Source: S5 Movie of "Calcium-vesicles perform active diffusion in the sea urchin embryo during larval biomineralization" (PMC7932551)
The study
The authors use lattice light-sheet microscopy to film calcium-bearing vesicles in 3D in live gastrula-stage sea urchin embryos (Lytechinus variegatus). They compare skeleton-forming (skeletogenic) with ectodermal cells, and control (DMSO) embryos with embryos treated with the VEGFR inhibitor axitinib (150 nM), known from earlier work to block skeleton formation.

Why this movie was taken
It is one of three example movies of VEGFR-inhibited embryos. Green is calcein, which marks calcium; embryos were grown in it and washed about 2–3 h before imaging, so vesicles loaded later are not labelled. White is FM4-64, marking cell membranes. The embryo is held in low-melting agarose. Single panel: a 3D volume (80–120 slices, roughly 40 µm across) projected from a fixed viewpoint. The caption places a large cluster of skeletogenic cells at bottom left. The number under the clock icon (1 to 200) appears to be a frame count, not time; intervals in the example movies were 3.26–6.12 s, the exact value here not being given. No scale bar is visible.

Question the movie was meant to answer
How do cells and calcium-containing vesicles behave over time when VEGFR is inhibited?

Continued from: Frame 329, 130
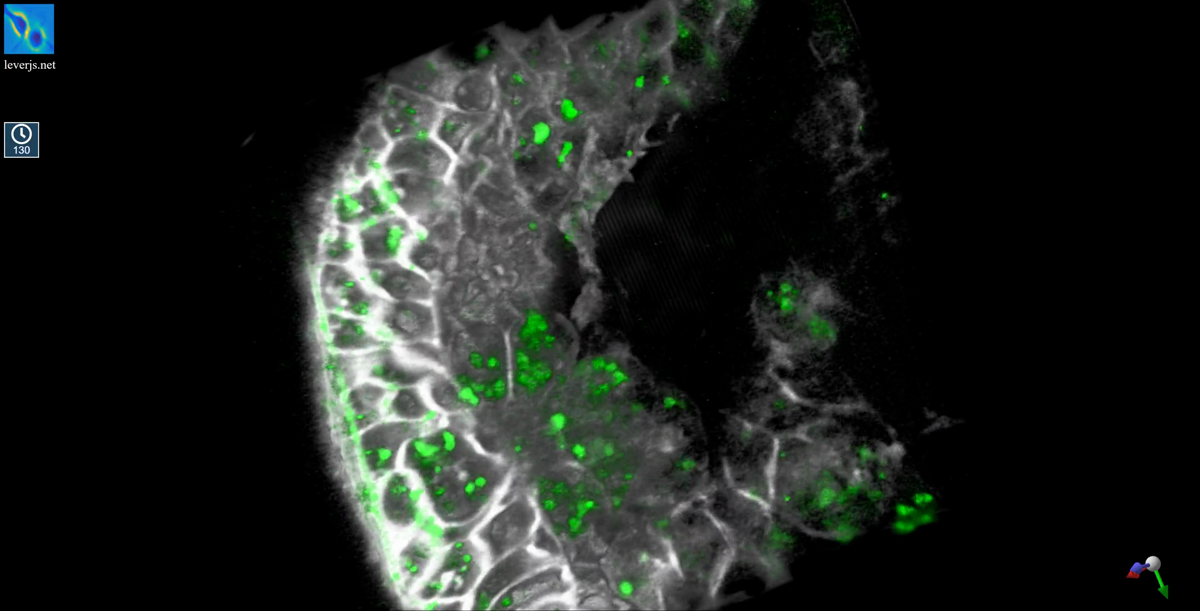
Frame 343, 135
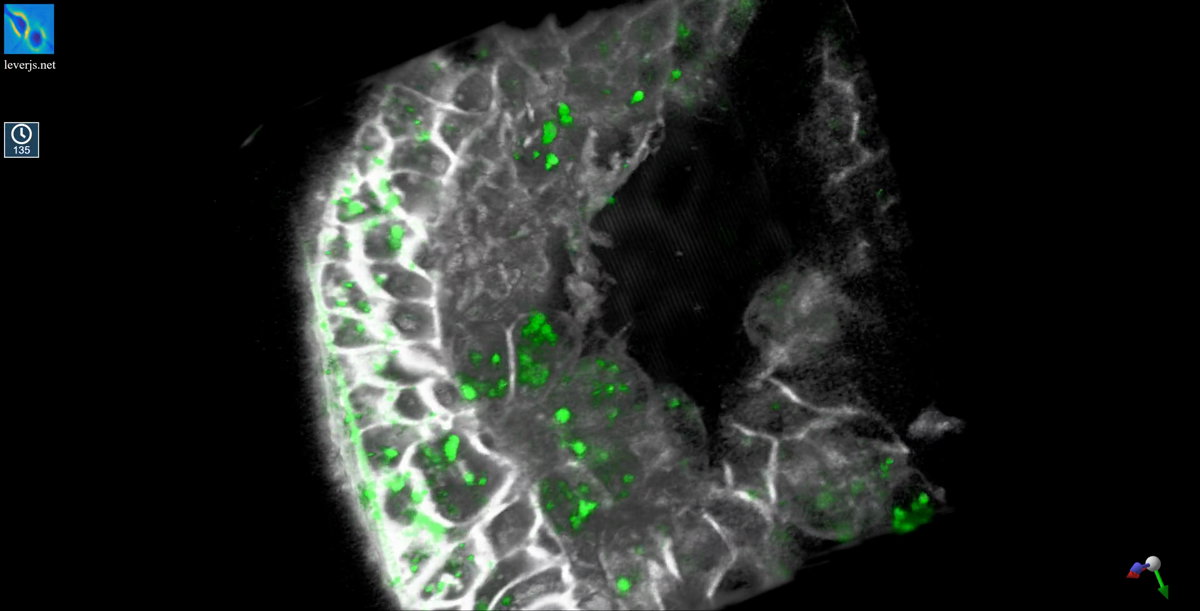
The large cluster now sends fine processes toward the second group, so probing comes from both sides with VEGFR blocked. Over five steps, perhaps 16 to 30 seconds, thin spikes rise from its upper cells as the swollen tip of the incoming process becomes ragged and sprouts short side branches into the blastocoel. Renewed actin-driven filopodia probably explain both. The tip stays beside the cluster, but the contact does not visibly widen or consolidate, and no calcein body crosses it.

Across the blastocoel, a rounded cell steadily loses calcein signal while its FM4-64 outline and the stalk joining it to the wall grow clearer. FM4-64 strengthens and calcein weakens in the near tissue over the same steps, so display scaling is the simplest reading: the cell's dim vesicles fall below what is shown while the cluster's brighter ones remain. Calcium release is not indicated.

In the cluster, a lower group of vesicles packs into an angular clump, again without evidence of fusion. Ectodermal borders hold, and no spicule-like rod appears.

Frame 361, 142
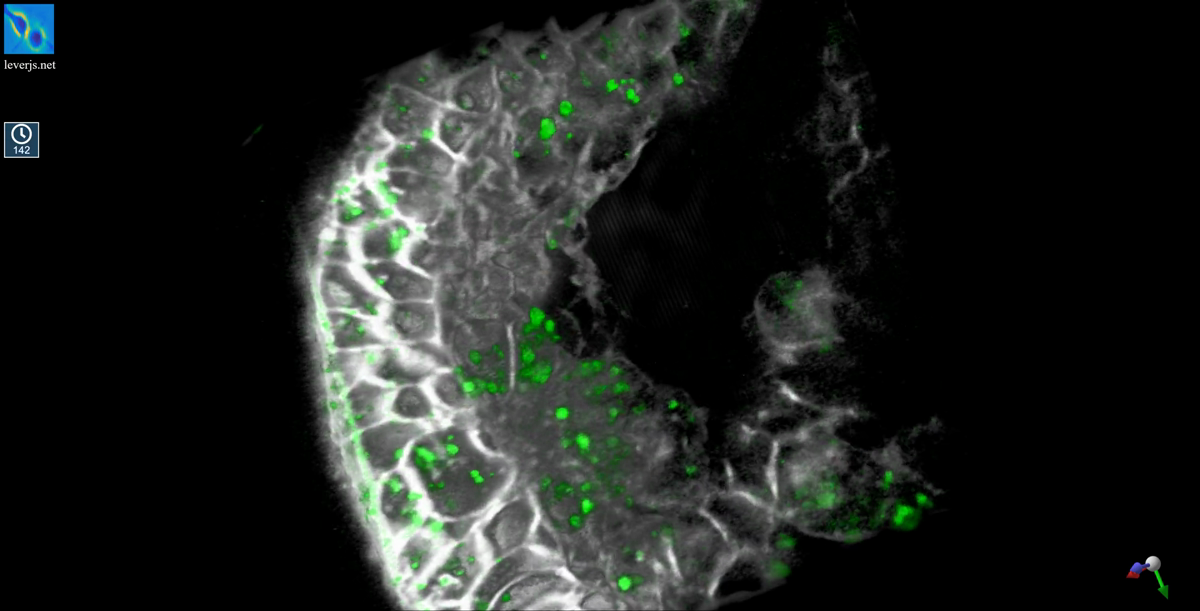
The incoming process loses bulk beside the large cluster, so the broad contact is not consolidating with VEGFR blocked. Over seven steps, perhaps 23 to 43 seconds, its swollen tip thins into a curved, then ragged strand, leaving fine, lacy filaments toward the cluster's upper cells. Cytoplasm is probably withdrawing while some filopodia stay attached, though weaker FM4-64 by the end may exaggerate the thinning. Small calcein bodies show near the process's base late on, but none visibly crosses.

In the second group, a lone vesicle gives way to a small knot of bodies, while elongated clumps nearby resolve into rounder ones. The cluster's angular clump also loosens, again fitting reversible packing.

Across the blastocoel, the rounded cell's calcein brightens and dims in step with the near tissue, even as a calcein haze comes and goes in the cell-free blastocoel, so display scaling rather than calcium movement explains its return. Its stalk seems to part from the wall, though the weaker FM4-64 at the end could hide a thin attachment. No spicule-like rod appears.

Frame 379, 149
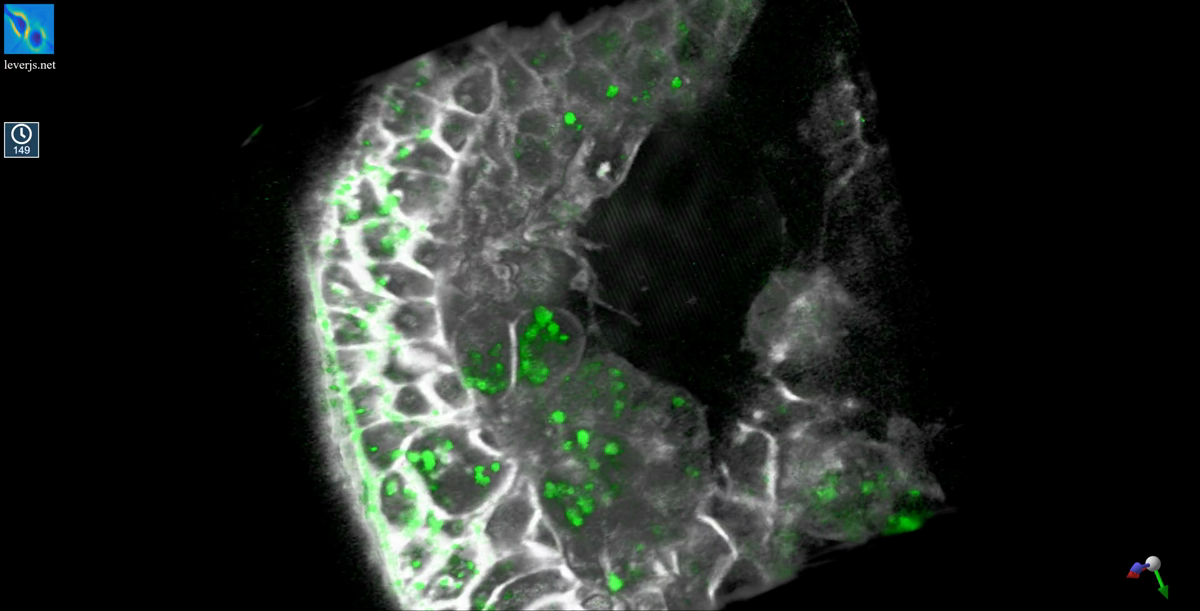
The second skeletogenic group now probes the open blastocoel as its bulky process toward the large cluster dwindles, so the broad link does not consolidate with VEGFR blocked. Over seven steps, perhaps 23 to 43 seconds, the ragged strand gives way to slender, spread filopodia. About midway a long, straight one appears, pointing past the cluster, and a shorter one drops from the same stump toward the cluster's upper cell, nearing its surface; both persist to the end. Actin bundles probably support them, though stronger FM4-64 may simply reveal existing processes. A fine connection could thus be re-forming while the thick one is lost.

The cluster's upper cell now shows a complete, smooth outline, with its vesicles packed against one side. Some lacy filaments I described at clock 142 were therefore probably parts of this cell's edge. Vesicles on both sides of the straight membrane stay put, and no calcein body crosses between groups.

The second group's largest calcein bodies are lost stepwise, probably moving in depth. Across the blastocoel, the rounded cell's calcein drops abruptly as FM4-64 fills in, so display scaling or depth remains likelier than calcium release. No spicule-like rod appears.

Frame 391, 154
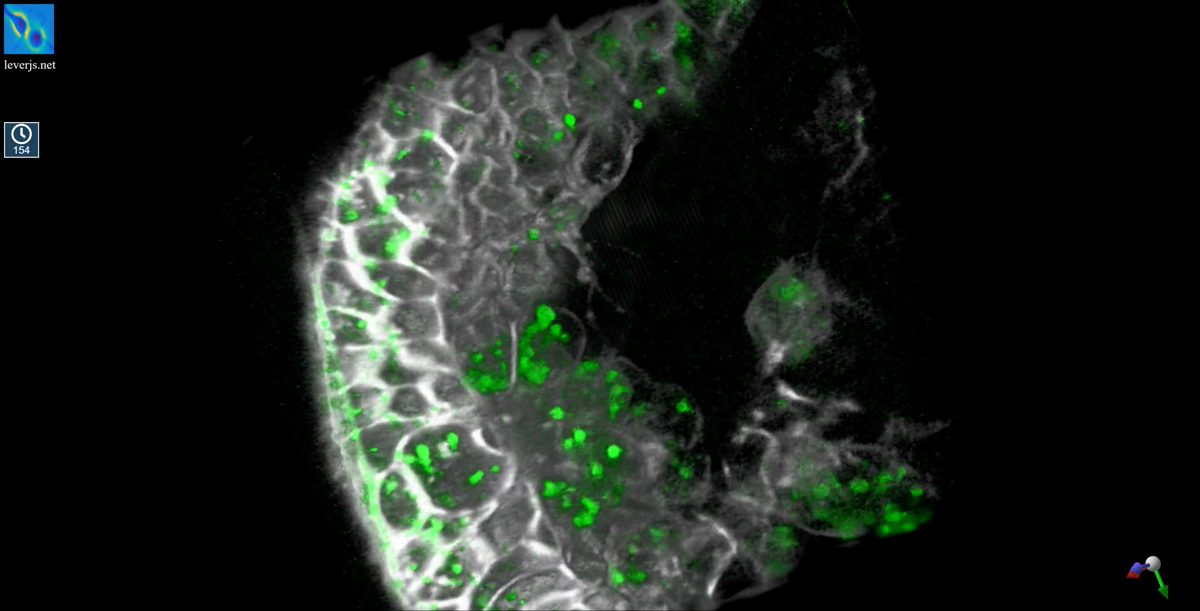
The second skeletogenic group is pulling in its probing filopodia with VEGFR blocked. Over five steps, perhaps 16 to 30 seconds, the spread of filopodia is reduced to a thin, beaded strand, and the long one shortens and bends midway before becoming faint. The persistence I noted at clock 149 was therefore brief. Actin bundles probably disassembled or were drawn back, though weaker FM4-64 at the end may hide fine tips. The strand approaches the cluster's upper cell, but no calcein body crosses.

Near this group's blastocoel margin, two small calcein bodies come to lie close together, while a strongly FM4-64-labelled body dims in the neighbouring cell. In the large cluster, a rounded lobe becomes outlined, its calcein body nearly fixed, and the brightest vesicles only jostle.

Across the blastocoel, calcein changes little at first, then strengthens in the rounded cell, the lower group and the near tissue in the same late step. That shared timing points to display scaling; calcium uptake remains unlikely. No spicule-like rod appears.

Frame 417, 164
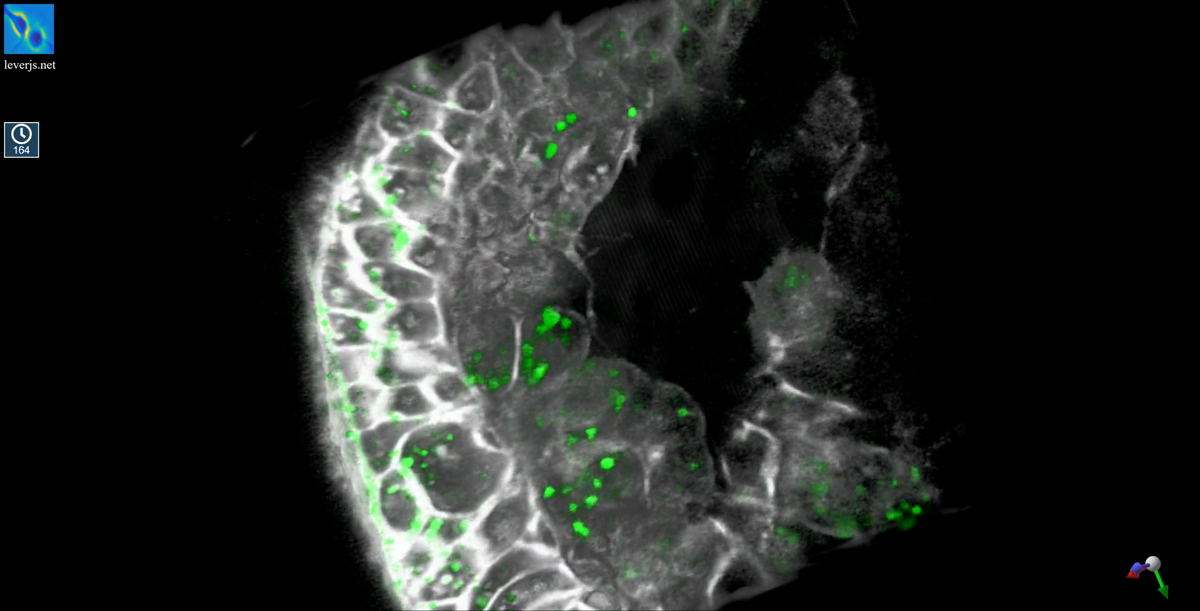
The second skeletogenic group re-extends a thin link toward the large cluster with VEGFR blocked. Over ten steps, perhaps 33 to 61 seconds, the branch pointing past the cluster is drawn in, while the branch beside it becomes one slender, curved process running down to the cluster's upper cell, seeming to touch its edge. A fine filament still projects sideways into the blastocoel. The retraction I described at clock 154 was therefore partial and soon reversed, as expected if actin-based processes keep probing. No calcein body crosses.

Across the blastocoel, the rounded cell sprouts short spikes, probably filopodial too.

In the large ectodermal cell beside the cluster, several big calcein bodies cluster, then give way to many small ones midway, suggesting a clump coming apart, though depth could contribute. Vesicles flanking the straight membrane stay on their own sides. At the last step, calcein bodies appear abruptly in the second group while a long-visible one vanishes. The ectoderm keeps its position as they do, so vesicles probably moved in and out of view within these cells, or behind brighter membrane; the embryo did not visibly jump. No spicule-like rod appears.

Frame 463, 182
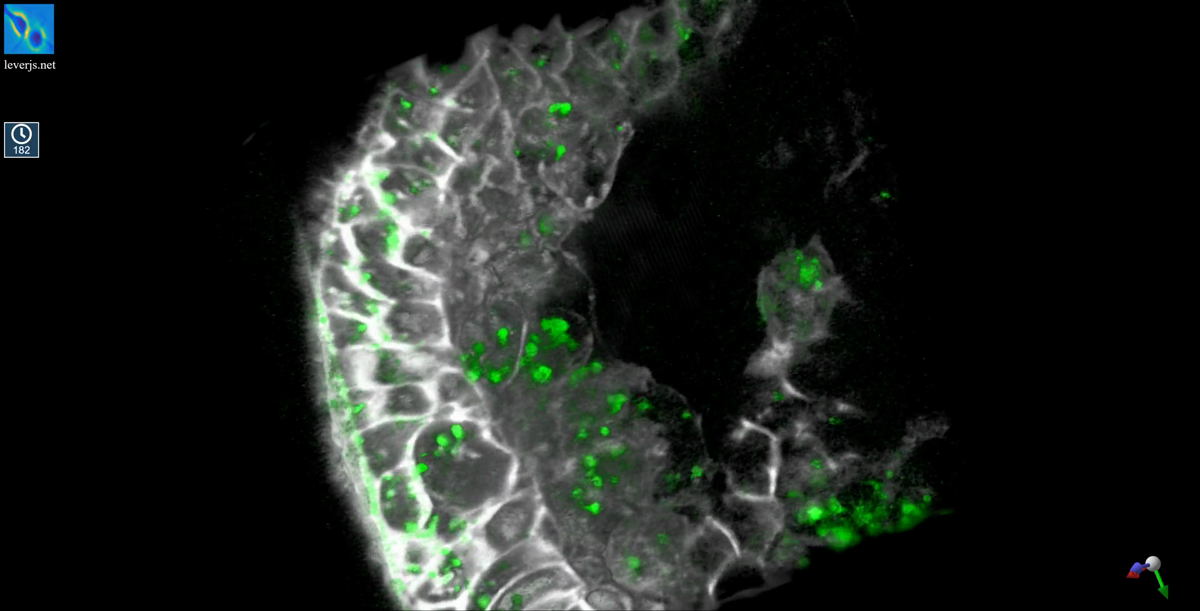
The second skeletogenic group keeps its slender link to the large cluster with VEGFR blocked, in place throughout, unlike the thick process that thinned within a dozen steps. Over eighteen steps, perhaps 60 to 110 seconds, the link's side branches are lost and it becomes a smooth, curved thread over the cluster's upper cell. The group's spiky margin also smooths into a rounded lobe. Adhesion at the tip probably stabilizes the thread while unattached filopodia withdraw, but it neither thickens nor visibly carries calcein. Within the lobe a compact, strongly FM4-64-labelled body appears early and stays near the margin before fading, probably internalized membrane; it lacks calcein.

Across the blastocoel, the rounded cell narrows and turns angular as its base swells into an FM4-64-rich lobe, probably remodelling its attachment. Calcein bodies build up below it over many steps, beyond the usual flicker; with external calcein washed out, vesicles moving into view are likelier than uptake.

In the large ectodermal cell, small vesicles give way to a few large bodies, so the clump I thought was coming apart has re-formed or moved back into view. The cluster's brightest central body is lost late, leaving smaller neighbours. No spicule-like rod appears.

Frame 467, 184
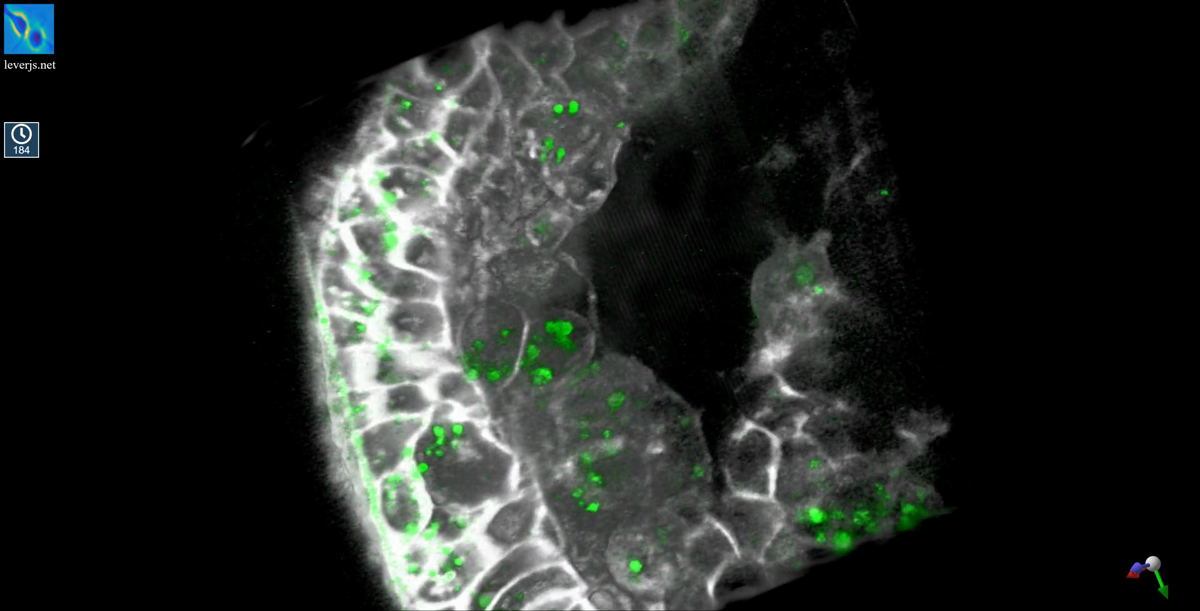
The skeletogenic cells mostly hold their arrangement over two steps, perhaps 7 to 12 seconds, and the slender link stays in place over the cluster's upper cell. Its persistence fits adhesion at the tip, still with no calcein body crossing.

Vesicle movement remains local. In the second group, a joined calcein clump becomes two round bodies side by side, probably closely packed vesicles separating. A body low in the cluster becomes compact and bright while most others dim, so that vesicle probably moved in depth or was joined by neighbours. In the large ectodermal cell, the few large bodies give way to smaller ones again, supporting reversible clumping.

Across the blastocoel, the rounded cell loses most of its calcein clump as FM4-64 fills in there and along the cluster's margin. This paired shift, seen before, suggests display scaling or depth rather than calcium release. No spicule-like rod appears.

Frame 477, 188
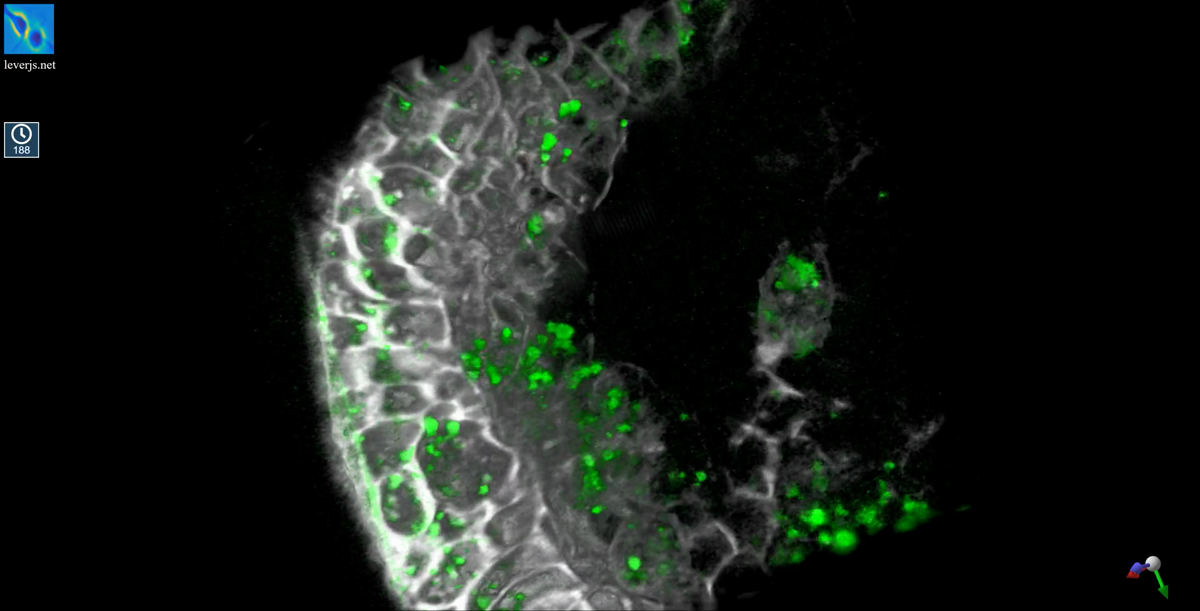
The calcium vesicles of the skeletogenic cells continue to shuffle locally with VEGFR blocked. Over four steps, perhaps 13 to 24 seconds, the second group's two round bodies come back together, so the separation I noted at clock 184 was brief, as expected of vesicles that touch and part without clear fusion. In the cluster's upper cells, one small vesicle brightens beside the straight membrane while its neighbours barely move, and none visibly crosses.

The slender link persists for three steps, then breaks into faint dots. Retraction is possible, but FM4-64 weakens in that same step across the cluster's cell outlines and much of the tissue. Calcein meanwhile strengthens in the cluster and returns to the rounded cell across the blastocoel. Many vesicles keep their positions through this jump, so display scaling, perhaps with a depth shift, is likelier than calcium uptake or sudden loss of membrane. Ectodermal borders hold, and no spicule-like rod appears.

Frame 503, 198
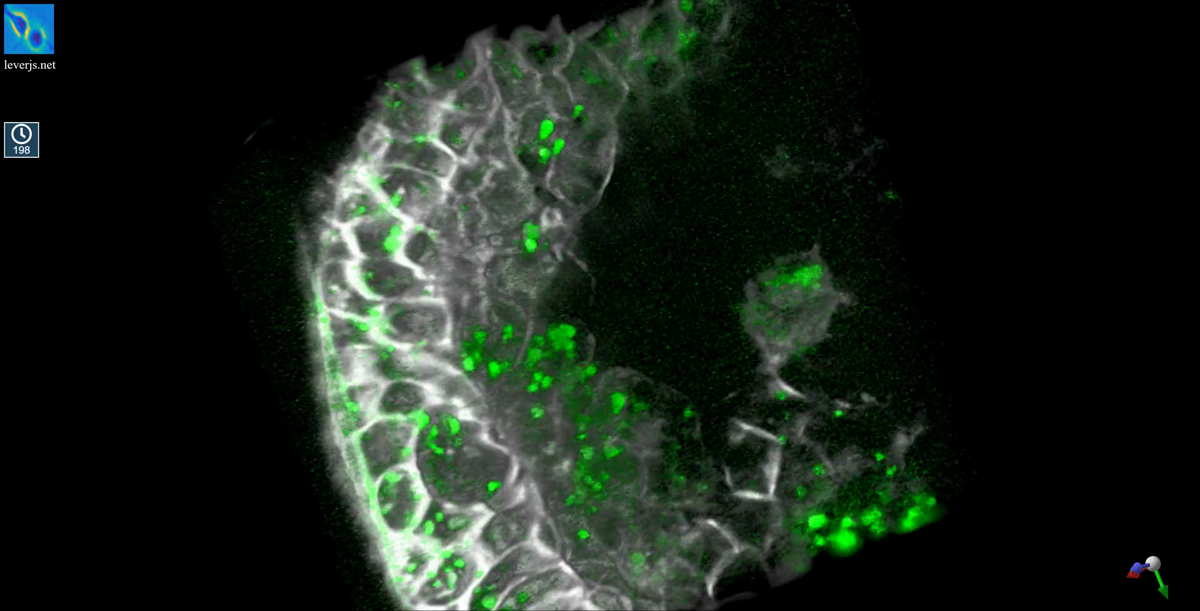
The rounded cell across the blastocoel reshapes itself with VEGFR blocked. Over ten steps, perhaps 33 to 61 seconds, its body first narrows slightly, then broadens as the FM4-64-rich lobe at its base thins to a stalk. Cytoplasm probably flows from the base into the body under cortical contraction, reversing the swelling I described at clock 182. Its calcein clump spreads into a band near the tip. A straight, filopodium-like process appears beside its foot late on, then fades, and a small ruffled patch of membrane changes shape farther along the wall.

The slender link stays faint but is probably still there: a curved filament from the second group and a short segment beyond it keep the old path down to the cluster's upper cell in nearly every step. That cell's own outline is equally reduced, so weak FM4-64 explains the gaps as well as breakage would. Beside a large calcein body in the second group, FM4-64 marks a small ring, probably a vacuole of internalized membrane.

Most cluster vesicles stay near their places. The final calcein haze fills even the cell-free blastocoel, strongly supporting display scaling over uptake. Ectodermal borders hold, and no spicule-like rod appears.

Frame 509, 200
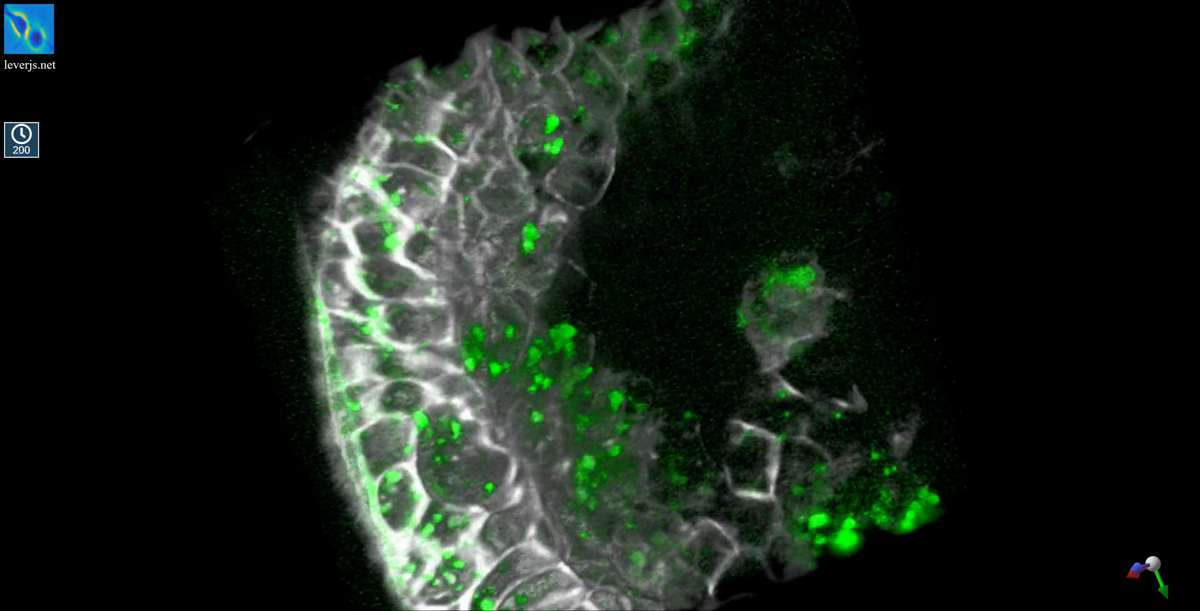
The rounded cell across the blastocoel keeps remodelling its attachment as the movie ends, still with VEGFR blocked. Over two steps, perhaps 7 to 12 seconds, its neck widens into a tapered base and the spike at its tip shortens. Farther along the wall, the ruffled patch of membrane condenses into a thick, upturned point; a gap separates it from the cell's foot, so it may belong to another process. Cytoplasm probably moves back toward the base. Calcein is also visible along the cell's side, away from the clump near its tip, perhaps by vesicle spreading or a slight tilt.

In the second group, clumped calcein bodies settle into two close neighbours, while most cluster vesicles stay in place. The slender link still shows as a curved filament and a fainter segment along its old path; whether it remains whole cannot be judged at this FM4-64 level.

Across this movie, inhibited cells keep probing and shuffling calcium vesicles, but no lasting thick bridge or spicule-like rod appears. Without a control here, subtler changes in speed or direction cannot be judged.

